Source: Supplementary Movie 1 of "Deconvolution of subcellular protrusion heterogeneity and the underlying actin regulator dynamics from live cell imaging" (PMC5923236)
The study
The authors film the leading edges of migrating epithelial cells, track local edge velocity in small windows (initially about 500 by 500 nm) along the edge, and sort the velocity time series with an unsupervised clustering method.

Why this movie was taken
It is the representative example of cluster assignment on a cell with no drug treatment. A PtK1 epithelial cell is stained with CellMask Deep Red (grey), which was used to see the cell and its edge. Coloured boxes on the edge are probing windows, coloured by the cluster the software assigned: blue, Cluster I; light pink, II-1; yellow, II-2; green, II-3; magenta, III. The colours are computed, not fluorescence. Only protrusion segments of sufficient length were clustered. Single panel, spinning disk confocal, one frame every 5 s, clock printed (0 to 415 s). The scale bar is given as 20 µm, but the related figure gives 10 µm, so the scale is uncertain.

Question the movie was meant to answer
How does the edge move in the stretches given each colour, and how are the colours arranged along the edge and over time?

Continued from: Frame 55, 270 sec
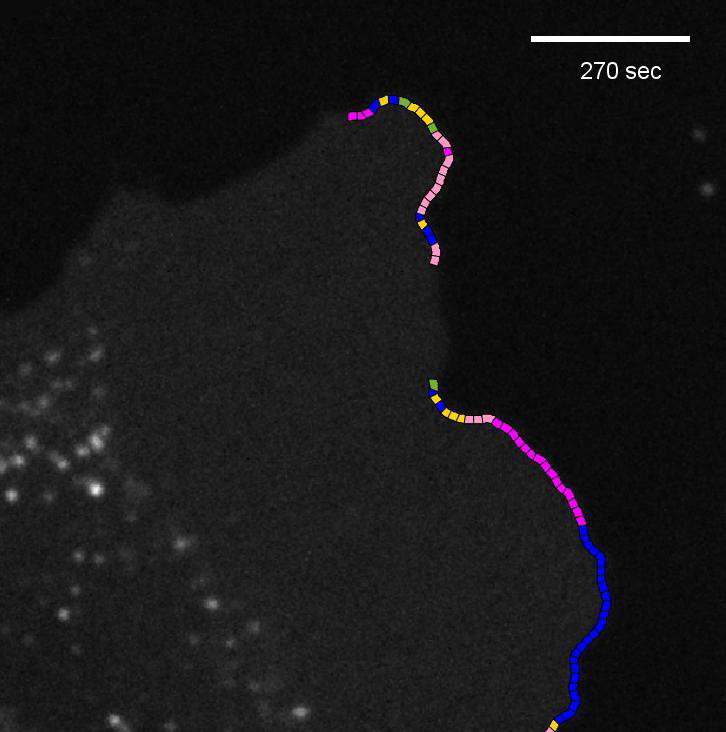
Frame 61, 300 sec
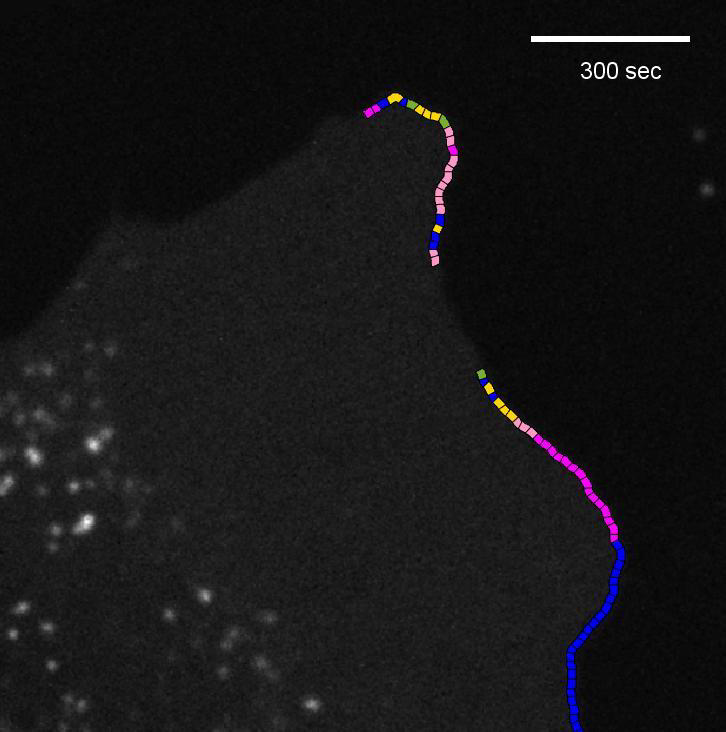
The cell turns its old recess into a sloping front, with sustained protrusion at the inner corner. II-3/II-2 edge moves out throughout, while II-2/II-1 edge beside it creeps until 285 s and then speeds up, straightening the contour. The unclassified floor rises with them but stays hinged at the upper flank. Actin assembly probably drives the corner; membrane tension could help smooth it.

In the lower bulge, the middle and outer part of Cluster III creeps until about 285 s and then speeds up together with the nearest Cluster I edge, carrying a shoulder outward, while inner Cluster III advances more slowly. Cluster I otherwise divides: the former tip stalls and the side beyond slips back slightly, so its peak shifts toward Cluster III. Local coupling therefore crosses the label boundary. Past the notch, edge that had been held starts to move out again.

On the upper flank, the pinned II-1 hollow and adjoining Cluster I/II-2 edge refill, mainly from 280 to 295 s. This return after retraction supports repeated bouts, though sliding windows make the period uncertain. The cell's opposite, unclassified side retracts.

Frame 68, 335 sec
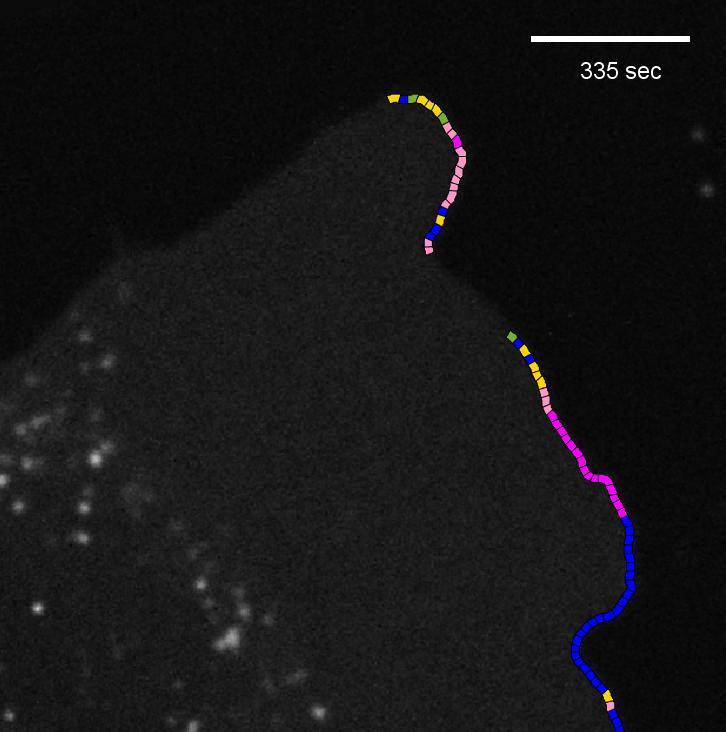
The cell fills the old recess from its inner corner, and the push spreads toward the lower bulge. II-3/II-2 edge advances throughout, leaving a kink against II-1 by 320 s. II-1 then catches up, while inner Cluster III moves out steadily. This order fits lateral spread of actin assembly, though membrane tension could also straighten the kink. The unclassified floor swings outward, but its hinge at the upper flank becomes a notch as Cluster I/II-2 edge there slips back slightly. Just above, II-1 fills its hollow by about 325 s, another bout at a site that has stalled before.

Within Cluster III, a mid-run spot stalls after about 320 s and becomes a step as both sides advance. Cluster I restarts at its former tip until 320 s, then plateaus, so its stall was temporary. Beyond it, edge including newly visible II-2/II-1 windows surges while the notch floor barely moves, perhaps held by adhesion or contraction. The opposite side keeps retracting.

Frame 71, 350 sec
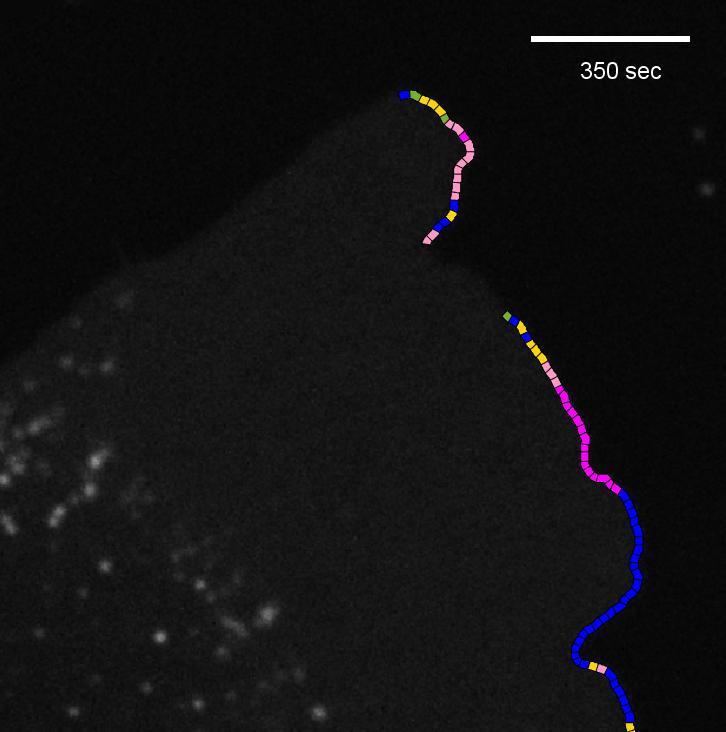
The cell pushes both sides of its recesses forward while a few spots stay held. From the inner corner, II-3/II-2, II-1 and inner Cluster III edge advance together at most steps and erase the kink, so the push has now reached well into Cluster III. It fades at the step: edge there hardly moves, and the Cluster III shoulder just beyond it stalls as well. Strong adhesion or weak filament assembly could pin this spot, and only a label for actin or adhesions would tell them apart.

Cluster I outside the step ends its plateau and advances unevenly, leaving a shallow dent between two crests by 350 s. Past the deeper notch, Cluster I and II-2/II-1 edge surges while the notch floor stays fixed, so the notch narrows.

On the upper flank, the II-1 crest and Cluster I/II-2 edge move out, but II-1 between them makes no net advance, so a hollow reopens by being outrun rather than by clear retraction; this fits short local bouts. The unclassified recess floor also keeps swelling outward.

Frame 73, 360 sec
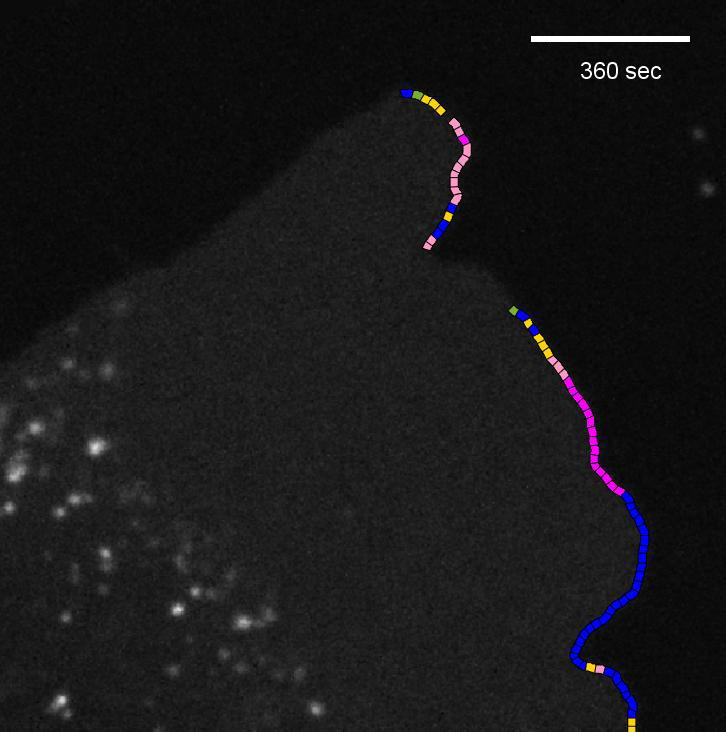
The cell frees the held spot in its lower bulge. From the inner corner through inner Cluster III, the edge keeps advancing at each step, and now the edge that had been stuck moves with it, turning the step from a ledge into a slope. The Cluster III shoulder beyond still barely moves, so restraint has probably eased, or assembly arrived, on the inner side alone. This extends the apparent lateral spread, although membrane tension could also help fill the corner.

Farther out, Cluster I fills its dent by 355 s, then its two crests part: the one nearer Cluster III creeps on while the other plateaus. The deeper notch floor stays held, and its far side advances more slowly than before.

On the upper flank, the II-1 crest holds until 355 s and then slips back, its hollow still open, while the gap between II-2 and II-1 windows suggests a bout ended there. The unclassified recess floor keeps advancing below, so protrusion remains out of phase across the old hinge.

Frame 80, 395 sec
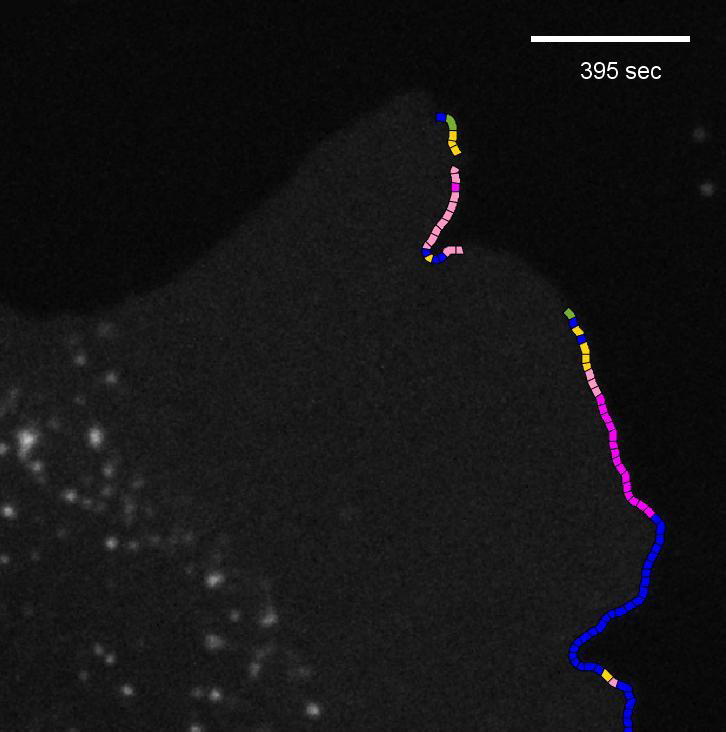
The cell now drives protrusion across the whole old recess and into the lower bulge. II-3/II-2 edge at the former inner corner moves out farthest, at a fairly even pace, and the unclassified floor swells with it. Inner Cluster III follows: its formerly held spot juts ahead at 370 s, then its neighbours catch up. The stalled outer Cluster III shoulder also moves out, although the step persists farther along the edge, so restraint is probably easing progressively rather than everywhere at once. Assembly spreading sideways fits this order, but release of adhesion or tension could also explain it.

Cluster I next to Cluster III creeps into a sharper crest, while the deep notch floor stays fixed and its far side stalls.

On the upper flank, the II-1 crest slips back, mainly after 375 s; its hollow disappears through this retreat, not refilling. Cluster I, II-2 and II-1 windows slide around the pinned hinge onto the swelling floor, so a window does not follow one fixed membrane patch. On the opposite side the unclassified edge still retracts next to the flank, but farther back, near the puncta-rich interior, it reverses and pushes out from about 370–375 s.

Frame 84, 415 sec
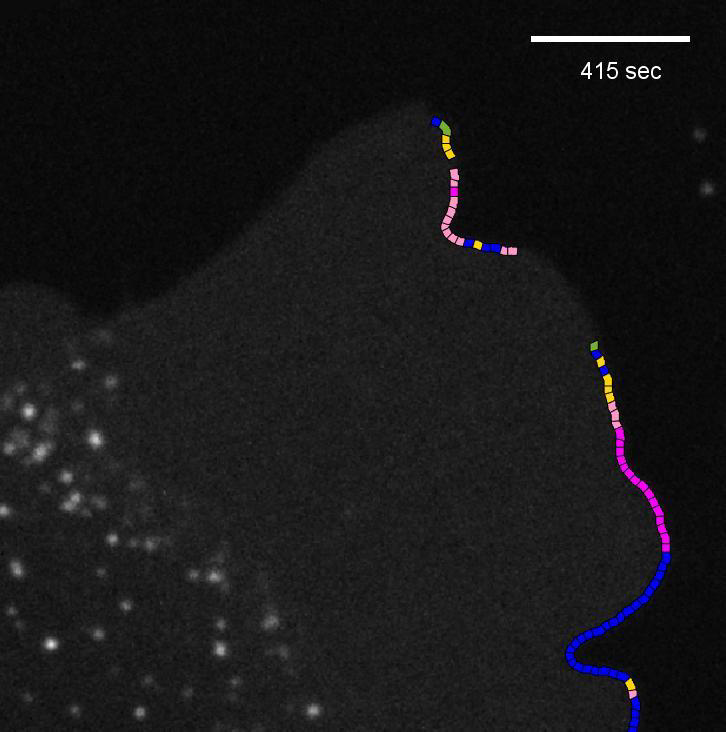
The cell's hinge now gives way: after holding until about 400 s, the notch between the upper flank and old recess moves outward, mostly between 400 and 410 s, filling as II-1 edge draws into it and becoming a blunt corner. Local assembly has probably resumed or restraint eased, although the flank's tip still retracts. The unclassified floor and II-2/II-1 edge beyond keep advancing.

In the lower bulge, the step in outer Cluster III fills, mainly by 410 s, then swells. A new recess forms farther inward, where Cluster III barely moves until 405 s and then creeps, so restraint shifts along the edge rather than simply easing outward. Cluster III windows spread over the crest, and Cluster I smooths its underside. The deep notch floor slips back slightly while its stalled far side resumes advance. The unclassified edge on the opposite side keeps pushing out and is now a distinct lobe.

By the end, protrusion has repeatedly moved between local sites: cluster labels summarise whole bouts, not speed at each instant.

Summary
The PtK1 cell advances by extending its lamellipodium in local bouts. Actin assembly probably drives each bout, opposed by contraction, retrograde flow, adhesion and membrane tension; CellMask shows only the resulting edge motion. At 0 s the cell has two upper lobes separated from a lower front by bays. By 130 s it turns the lower bay into a bulge: Cluster I edge speeds up first, and Cluster III follows roughly 30 s later. Meanwhile the central lobe withdraws, and by 200 s its remnant lies at the bottom of a recess. From about 215 s the cell refills that recess, and the edge there becomes a main site of advance by 395–415 s. The upper flank advances in staggered bouts, then its II-1 crest slips back after 355 s. Much of the opposite side retracts before part of it pushes out a new lobe from about 370–375 s. The cell thus redirects its front by pushing, pausing and retracting at neighbouring sites.

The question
The movie answers partly. Arrangement is clear: Cluster III forms a long run beside Cluster I in the lower bulge, while the upper flank mixes classes, mainly Cluster II later on. Much of this order persists (0, 170, 215, 335, 415 s), although runs shorten, slide and gain windows; II-2 and II-1 replace Cluster III at one corner by 115 s. Motion overlaps strongly. If the bar is 10 µm, which 500 nm starting windows support, mean speeds are about 2.3 µm/min for III and II-3, 1.9 for I, 1.8 for II-2 and 1.5 for II-1, each varying by about 2.6. Cluster III in the lower bulge does accelerate, from below 0.5 µm/min before 75 s to 3–5.5 at 75–225 s, then surges and stalls. Cluster I there climbs to about 6 µm/min by 100–125 s, then mostly creeps after 200 s. II-1 shows repeated bouts without an established period. Later work from this line split the heterogeneous "fluctuating" class into steady and bursting protrusion (PMC11538677), consistent with Cluster I's mixed behaviour here. Testing the classes needs velocity traces aligned to protrusion onset.

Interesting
First, the Cluster I notch floor stays nearly fixed from 335 s to about 410 s, then slips back slightly, while edge on both sides moves past it. Adhesion or local contraction could hold it; the pinning is clear, its cause is not. Imaging paxillin and myosin II, then locally inhibiting myosin, would test this.

Second, advance appears to pass from the recess corner through II-1 into inner Cluster III (300–360 s), and earlier from Cluster I to Cluster III, crossing labels. Lateral spread of actin-promoting signals is plausible, with moderate confidence; membrane tension or independent bouts could look similar. Velocity cross-correlation with a Rac sensor, plus local Rac photoactivation, could separate these.

Third, the bright, probably endocytic puncta stay well behind the lower front, and the puncta-poor zone more than doubles in width by about 200 s, then changes little overall as the bulge slows. The front may outrun vesicle transport, or its thin sheet may exclude vesicles. The widening is clear, the explanation uncertain; tracking labelled endosomes and microtubules while measuring cell thickness would help.

